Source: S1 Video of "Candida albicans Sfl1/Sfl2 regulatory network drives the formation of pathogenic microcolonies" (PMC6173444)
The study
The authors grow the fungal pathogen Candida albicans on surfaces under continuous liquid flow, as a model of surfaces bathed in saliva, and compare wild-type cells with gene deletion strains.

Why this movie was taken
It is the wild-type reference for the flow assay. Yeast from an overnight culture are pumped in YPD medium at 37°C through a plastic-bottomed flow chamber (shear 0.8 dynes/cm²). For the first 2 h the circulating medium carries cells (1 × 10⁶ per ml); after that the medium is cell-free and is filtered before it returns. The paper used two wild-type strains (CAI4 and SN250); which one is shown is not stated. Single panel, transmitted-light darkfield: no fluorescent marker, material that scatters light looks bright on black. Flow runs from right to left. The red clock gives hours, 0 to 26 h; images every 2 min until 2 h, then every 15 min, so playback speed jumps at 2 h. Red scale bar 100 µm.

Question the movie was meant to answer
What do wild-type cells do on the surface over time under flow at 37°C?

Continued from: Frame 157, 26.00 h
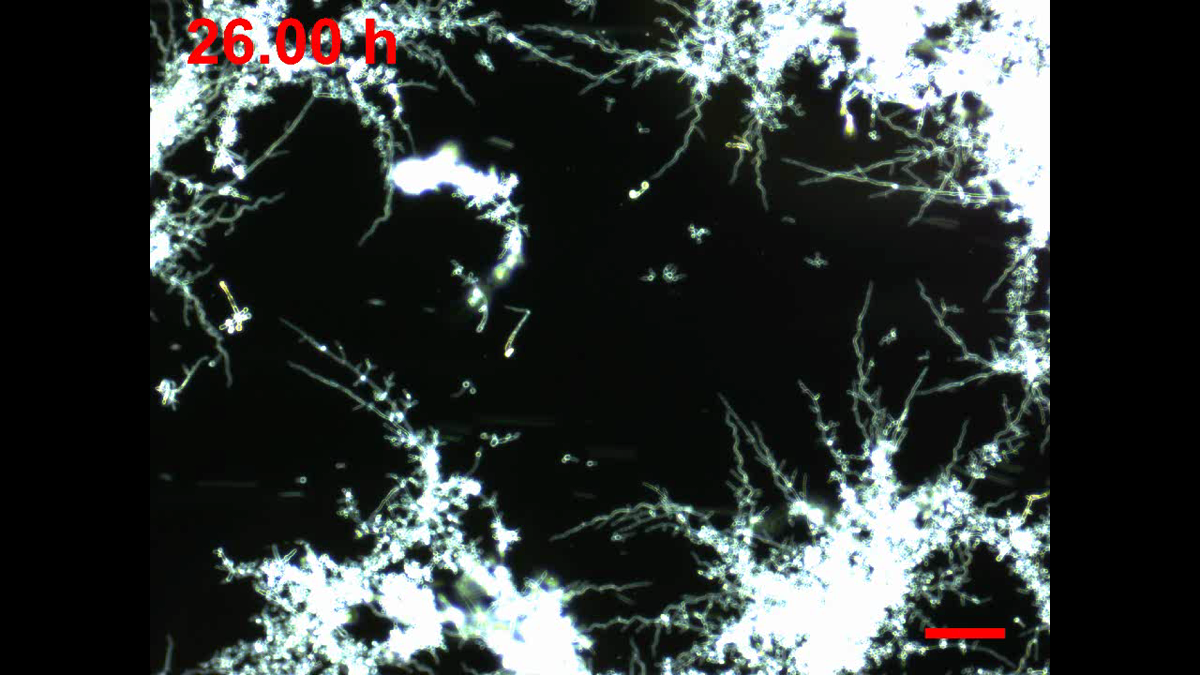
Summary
*Candida albicans* colonises a surface under flow when adhesion and growth outpace drag. Yeast settle by capture, reaching roughly 80–90 attached cells or groups by 0.23 h. Germ tubes appear by about 0.6 h, fitting the usual 37°C hyphal induction, and newcomers then increasingly join attached groups, probably through adhesins such as Als3 and Hwp1. After seeding ends at 2 h, tubes lengthen markedly by 2.50 h.

Detachment then selects among founders in steps. At 2.75, 3.25, 3.75, 4.75, 5.50 and 6.75 h, about 35–40% of the covered area is stripped or displaced within 15 min; between steps cells mostly hold and cover regrows, until a minority of founders remains by 7.75 h. From about 8 h these build colonies by tip extension, branching and lateral cells. Bulk remains vulnerable: cores roll or shed from 18.50 h, the left colony tears off almost whole by 20.50 h, and the central clump leaves by 21.75 h. Low-lying hyphae more often endure. In the quieter last hours, margins advance with and against the flow, and colonies begin to merge by 26.00 h.

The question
Wild-type cells attach as yeast, germinate, mostly detach, and then rebuild cover as hyphal colonies from a few survivors. The movie answers this clearly for this field: 0.00 to 2.50 h show capture and germination, 2.75 to 7.75 h show stepwise loss, 15.50 h shows sparse colonies, 20.50 h shows a large detachment, and 26.00 h shows dense, merging colonies with bare plastic between them.

Why cells detach is only partly answered. The sudden, field-wide steps point to brief flow disturbances, but without markers or a flow record these cannot be separated from weak adhesion. One field of one unnamed strain cannot show how typical the timing is; other 37°C flow work found colonies unevenly spread over the slide [PMC5715965]. Growth above the plastic is poorly resolved.

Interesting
First, most founders leave in abrupt steps between 2.75 and 7.50 h, after germination. The large steps take small groups as often as large ones, so size-dependent drag alone does not explain them. Among the paper's mutants, Δtye7 cover rises without such steps, while Δefg1 loses almost everything between 7.00 and 7.25 h; adhesion may set what a disturbance removes. An abrupt loss of adhesion is known from early biofilms in rich medium [PMC2647545], but as one transition. I am confident of the steps, not their cause. Logged pressure, adhesin reporters and stepped shear would separate disturbance from changing adhesion.

Second, from about 14 h bulk often leaves while low-lying hyphae stay, as with the central clump at 21.75 h, although the left colony lost both. Cell-cell bonds may be weaker than bonds to plastic, with colony size and cohesion deciding what is torn away. I am moderately sure. Confocal imaging with measured shear ramps, in strains altered in cell-cell adhesion or matrix, would test this.

Third, neighbouring lower-left tips advanced at about 45 and 10 µm/h between 24.75 and 26.00 h. Tip age, damage or local hyphal programme could differ. The difference is clear but rests on one pair, and tilt out of the plane could contribute. Tracking many tips in three dimensions with Spitzenkörper and hyphal-gene reporters would test it.

